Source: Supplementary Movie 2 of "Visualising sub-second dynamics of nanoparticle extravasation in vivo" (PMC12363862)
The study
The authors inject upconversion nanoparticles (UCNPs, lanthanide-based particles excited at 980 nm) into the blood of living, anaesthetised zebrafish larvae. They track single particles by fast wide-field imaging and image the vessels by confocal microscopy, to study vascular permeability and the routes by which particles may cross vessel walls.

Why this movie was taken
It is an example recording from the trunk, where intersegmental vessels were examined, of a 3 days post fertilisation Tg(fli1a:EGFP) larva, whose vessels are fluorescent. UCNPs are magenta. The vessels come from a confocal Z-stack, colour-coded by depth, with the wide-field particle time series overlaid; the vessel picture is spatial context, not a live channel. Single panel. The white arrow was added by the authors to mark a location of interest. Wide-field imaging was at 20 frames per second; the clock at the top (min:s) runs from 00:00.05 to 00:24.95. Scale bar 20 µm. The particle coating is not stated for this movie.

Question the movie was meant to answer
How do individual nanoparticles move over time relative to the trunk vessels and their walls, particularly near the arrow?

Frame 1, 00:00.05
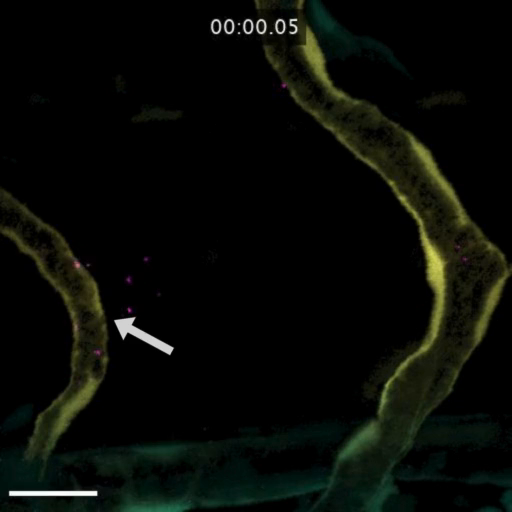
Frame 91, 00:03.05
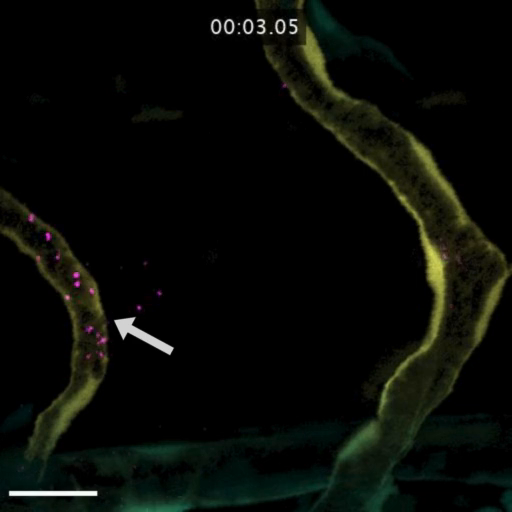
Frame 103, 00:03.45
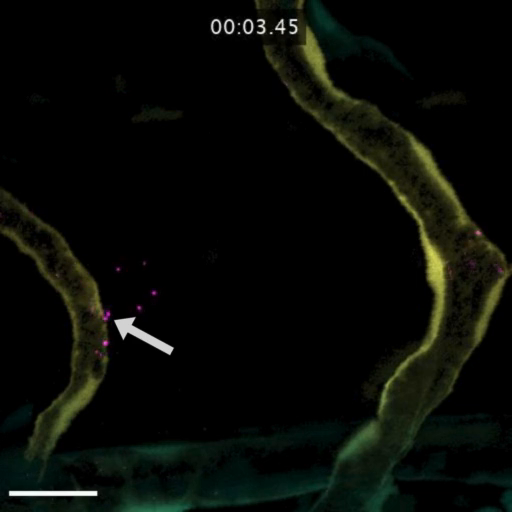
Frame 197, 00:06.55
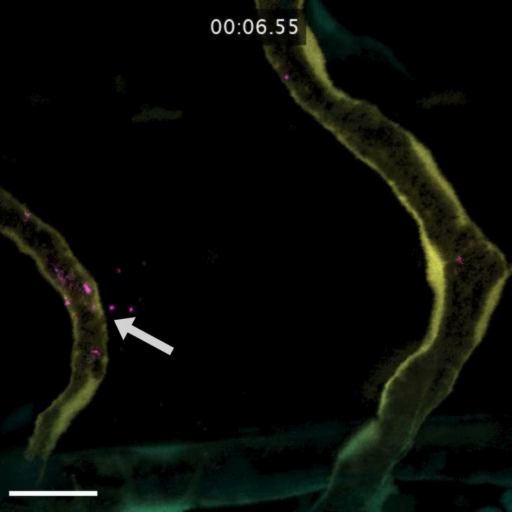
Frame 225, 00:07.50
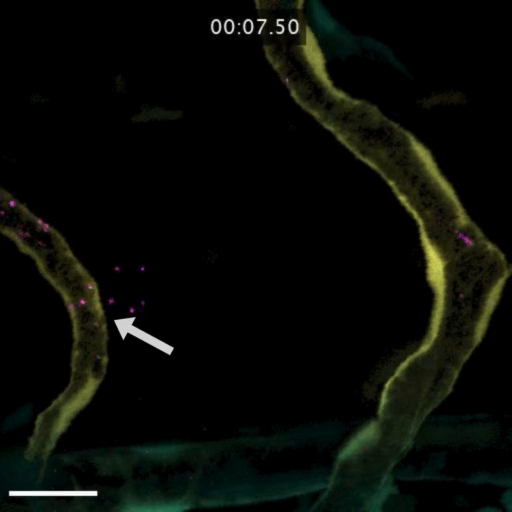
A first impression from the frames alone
A fifth UCNP appears just outside the wall during a flow surge and stays in the tissue. Seen: nothing is detectable just outside from about 2.9 to 3.1 s. A faint spot lies about 1 µm beyond the wall from 3.2 s. By 3.45-3.55 s a compact pair spans wall and tissue, and by 4.30 s a separate particle is left outside, so five rather than four UCNPs are present from then on. A UCNP sat at this same wall stretch at 0.70 and 2.85 s. Inference: if this is a crossing, the last step took a few tenths of a second. That is short for full vesicular transcytosis starting from capture and fits passage through an already open gap, or release of a particle already inside the wall. The gradual brightening also fits entry from another focal plane. The coincidence with a surge raises the question whether a pressure pulse helps expel particles, but there is only one event.

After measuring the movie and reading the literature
Authors' own vessel-crossing particle, timed too late
In one movie one nanoparticle appears just outside a fish trunk vessel and stays there; it is the escape the authors themselves marked and tracked, its path begins about a second earlier than the first reader thought, and nothing ties it to a flow surge.

In this one movie, one more nanoparticle lies outside the left trunk vessel after about 3.2 s than before. At least five outside spots are seen in 12 of 46 frames before 3.1 s and in 141 of 141 frames between 3.6 and 13 s; later, 24 of 180 frames show fewer. The newcomer is 1.6 µm from the vessel edge by 3.65 s and wanders for about 19 s. It is not a rendering fault.

What cannot be tested comes first. There is no depth read-out, the vessel is a static picture, and one time point at the critical moment is missing. The passage through the wall is therefore inferred.

The first reading is timed too late. The outside spot is clear by 3.15-3.25 s, before the "pair" at 3.45-3.55 s, and the pair's other member is best read as a lumen particle passing by. Earlier, a particle arrives at 2.25 s and lingers at the wall until 2.75 s, the only prolonged stay at this site in the movie.

That is the authors' particle. Fitting their displacement plot to my track gives a start at 2.15 s (range 1.85-2.3 s) within a pixel or so of where a particle is seen at 2.25 s. Their caption places the extravasation at the arrow around 3 s, and their text already reads it as rapid, potentially paracellular passage. The event and the fast-gate idea are thus in the paper.

Three measurements speak against certainty. At 2.85 s a bright spot lies where flow could have carried the lingering particle. The weak outside signal at 2.95 s hardly exceeds an earlier flicker. And all five outside particles go dim and bright again, 23 times in about 18 s, so gradual brightening fits focus change as well as a crossing. I put a true crossing here at about 60% and entry from another focal plane at about 35%. The route through the wall is untested.

The surge idea has no support. The strongest lumen signal, at 3.25 s, follows the first outside signals; 66% of the movie lies within half a second of a surge peak. With one event it is not refuted either.

None of the three other movies is a trunk recording, so nothing can repeat. The nearest independent result is rare dextran bursts from 3 dpf zebrafish brain vessels, in bulk and slower. What remains new is small: a possible 0.3 s wall stay in one event, and a caution about linking particles across a dim interval.

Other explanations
1. Out-of-focus entry: already outside, above or below focus, then drifted in. FOR: gradual brightening at nearly fixed x-y; four UCNPs already nearby; 23 comparable brightening episodes in 5 of 5 outside tracks; the alternative fate of the wall particle at 2.85 s; flicker at 1.95 s. AGAINST: a wall stay at the same spot just before; the outside count rises by one and holds for 141 of 141 frames. About 0.35.

2. Crossing at 3.45-3.55 s by the pair, as first read. AGAINST: outside spot present from 3.15 s; the partner continues along the lumen. About 0.05.

3. Expulsion by a pressure pulse. One event; 66% of time lies within 0.5 s of a surge peak; lumen signal measures particle supply, not pressure. Needs many events aligned to phase against random times; cannot be run here. Unsupported, not refuted.

4. Rendering or compression artefact. AGAINST: persists and moves independently for about 19 s. Below 0.02.

Rivals 1, 2 and 4 compete with the main reading; rival 3 concerns cause only.

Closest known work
PMC12363862 (opened; source): same event, same particle, same fast/paracellular reading. Left over: a short wall stay and the ambiguity of the link across a dim interval.

PMC6726461 (opened, passages on bursts): nearest independent paper. 3 dpf zebrafish brain vessels show rare dextran bursts within a minute, attributed to occasional transient rupture, beside steady leakage. Bulk tracer, brain, much slower.

PMC6490974 (not opened; abstract opening only): tracer beads in 3 dpf intersegmental vessels for flow measurement.

Five further searches on nanoparticle extravasation, pulsatile leakage and vascular bursts showed no phase-aligned single-particle crossing study in the results returned; a limited search.

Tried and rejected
- Idea that the authors joined the 3.25-3.45 s lumen particle to the outside spot: rejected, Fig. 2f fit puts their start at 1.85-2.3 s.
- Brightening as evidence of crossing: rejected, 5 of 5 outside tracks do it repeatedly.
- Surge coupling: untestable with one event and 43-66% coverage.
- Missing even frames could not be recovered.
- Track links after about 22.5 s jump into the lumen, and a few points before that (e.g. 14.5 s) look doubtful; my MSD values for this track are therefore not used.
- First script failed on memory and was rerun.

